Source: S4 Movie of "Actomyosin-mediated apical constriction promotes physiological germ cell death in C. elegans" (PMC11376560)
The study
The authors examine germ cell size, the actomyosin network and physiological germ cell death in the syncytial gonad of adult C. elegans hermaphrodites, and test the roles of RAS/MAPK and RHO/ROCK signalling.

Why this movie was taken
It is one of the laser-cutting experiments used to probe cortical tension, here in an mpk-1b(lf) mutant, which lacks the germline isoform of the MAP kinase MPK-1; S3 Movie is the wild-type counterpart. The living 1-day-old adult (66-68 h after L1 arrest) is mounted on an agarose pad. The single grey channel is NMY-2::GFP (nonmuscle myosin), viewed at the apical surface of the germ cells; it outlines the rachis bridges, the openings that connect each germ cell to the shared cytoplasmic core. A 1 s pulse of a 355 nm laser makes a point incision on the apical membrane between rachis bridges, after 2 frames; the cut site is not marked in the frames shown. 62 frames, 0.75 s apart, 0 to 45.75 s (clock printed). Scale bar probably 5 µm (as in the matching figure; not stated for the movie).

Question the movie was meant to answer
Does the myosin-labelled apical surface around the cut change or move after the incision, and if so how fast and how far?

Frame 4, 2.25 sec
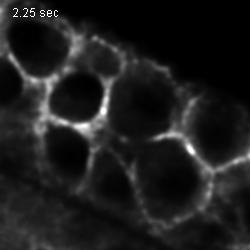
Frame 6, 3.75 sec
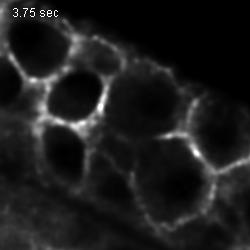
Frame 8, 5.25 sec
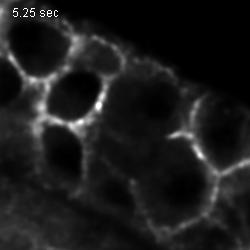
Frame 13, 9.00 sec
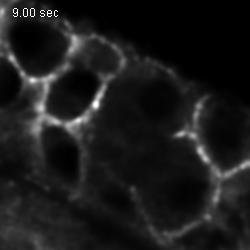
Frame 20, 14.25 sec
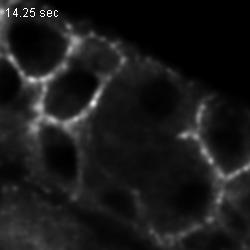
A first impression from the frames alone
A compact NMY-2 focus appears transiently at an uncut junction while the rest of the network dims. Seen: before the cut this junction holds only diffuse, moderate NMY-2. From about 4.5 s a compact spot emerges. It is conspicuous at about 6-11 s and weakens by about 14 s, while most other rims hold steady or dim. Bleaching cannot produce a local gain. Established: myosin-II can accumulate where cortical load or strain changes. Inference: load passed on from the broken junction may recruit or compact myosin at a remote node within seconds, as a distant and temporary response in place of recruitment at the wound. A filament cluster passing through focus, or simple geometric compaction as the junction is pushed, could look the same. The notes looked for NMY-2 only at the cut edge and missed this.

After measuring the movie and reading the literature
Distant myosin spot brightens after cut, cause unresolved
After a laser cut in one worm gonad, one uncut junction showed a myosin spot about 16% brighter for a few seconds, but the total signal around it did not clearly rise, and this single-plane movie cannot tell new myosin from reshaping or a change of focus.

The missing tests first. There is no uncut recording, no z-stack and no membrane marker, and only two frames precede the cut. Whether the cut causes this spot, and whether myosin is added, cannot be settled here.

What is seen, in 1 of 1 junction of one mutant animal: when the cortex is cut the network springs apart, the bridge to the left is pushed away, and a spot at its far corner brightens by about 16% (174 to 202, noise about 8) before fading by frame 20. Among 23 tracked maxima more than 65 px from the cut it has the second largest gain. The junction was already bright, so the description of a new focus is somewhat strong.

Does the total rise? In absolute terms, not clearly: the gain is 1.15 within 3 px, 1.04 within 6, 0.95 within 10 and 0.91 within 14, and box and strip sums fall. But nearby junctions dim too. Against eight control points the spot is higher by 0.07 at 6 px and 0.03 at 10 px. A blob of real extra signal as bright as the spot would add 0.16 and 0.10, while the controls range over 0.59-1.07 and 0.57-1.05. Full recruitment is not indicated, but a partial gain cannot be excluded. I had first treated this test as decisive; it is not.

Nor is compaction shown. The ring around the spot dims as it does around controls (0.86, 0.87), local flow compresses by only 3-7%, and compression does not predict brightening. Sharpness in the region rises and falls, and nuclei enter view in opened cells, which suggests movement through the plane; yet the next cluster brightens by only 4%.

The wild-type movie, also cut, has 4 of 32 distant maxima gaining at least 16%, but there the gain extends to 14 px. Gains of this size are therefore not unique, though that movie is no baseline for unperturbed tissue.

I favour passive reshaping or local refocusing (60%), because the rise accompanies displacement and because published NMY-2 exchange is slow: half-time 104 s, 53% mobile, about 2% in 6 s by my arithmetic. Fluctuation is 20%; active clustering or recruitment 15%.

The source paper tracks foci for position and shows this animal only at 0 and 28.5 s. The nearest earlier study cut the same tissue and measured recoil and bridge shape. What remains new is one small, brief peak gain whose cause is untested.

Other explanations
1. Ordinary fluctuation or movement of clusters unrelated to the cut: about 20%. For: 4 of 32 distant wild-type maxima gain as much. Against: only 1 of the other 22 distant maxima in this movie does; the rise is fairly steady; S3 was also cut, so it is not a no-cut baseline. 2. Active clustering of local NMY-2, or load-driven recruitment: about 15% together, recruitment about 5%. For: timing; r6 excess of 0.07 over controls, about 40% of what fully added signal would give; distant integrated gains occur in S3. Against: excess lies within control scatter; published NMY-2 recovery t1/2 104 s, 53% mobile, from which I calculate about 2% exchange in 6 s, though that is an unperturbed rate. 3. Other, including a contrast illusion from dimming: about 5%; cannot explain a raw rise of about 28 units. Clipping and repeated frames excluded. Bleaching cannot cause the gain; it could hide one, but S3 loses only 8% in 62 frames and other tissue here stays near 37; display correction is unknown.

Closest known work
Nearest: PMC6224597 (opened): same tissue, point and line cuts, recoil and shape change of bridges near and away from the cut; NMY-2 FRAP t1/2 104 s, 53% mobile. No NMY-2 intensity at distant junctions after a cut in the passages read; what is left as new is one brief 16% peak gain at one junction. PMC10112912 (opened): rachis cuts in cap-1(RNAi), recoil only in the passages read. PMC4958320 (opened): Drosophila, myosin concentrates by flow with total constant; similar principle, but there total was measured, here it is not resolved. PMC10022687 (opened): transient Myosin II at a forming boundary, not tension-dependent. PMC12516192 (abstract only): wound lysate triggers transient contraction in Xenopus epithelium.

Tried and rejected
My first draft took the flat total as decisive and called the spot an artefact; the injection test with control junctions showed too little power, so both were withdrawn. It also said the spot is not singular here; re-tracking with distance from the cut makes it second of 23. Points (58,118) 1.21 and (75,48) 1.15 came from tracking anchored at frame 1; anchored at frame 12, (75,48) falls to 1.08 and (58,118) is not recovered, so they are not used. (195,166) 1.40 is near the torn end. First 3-px tracking of named spots failed for several. The bright spot facing the cut was saturated before the cut and is not the reported one. Flow compression as full explanation rejected. The S3 cut position was estimated by eye from the hole.

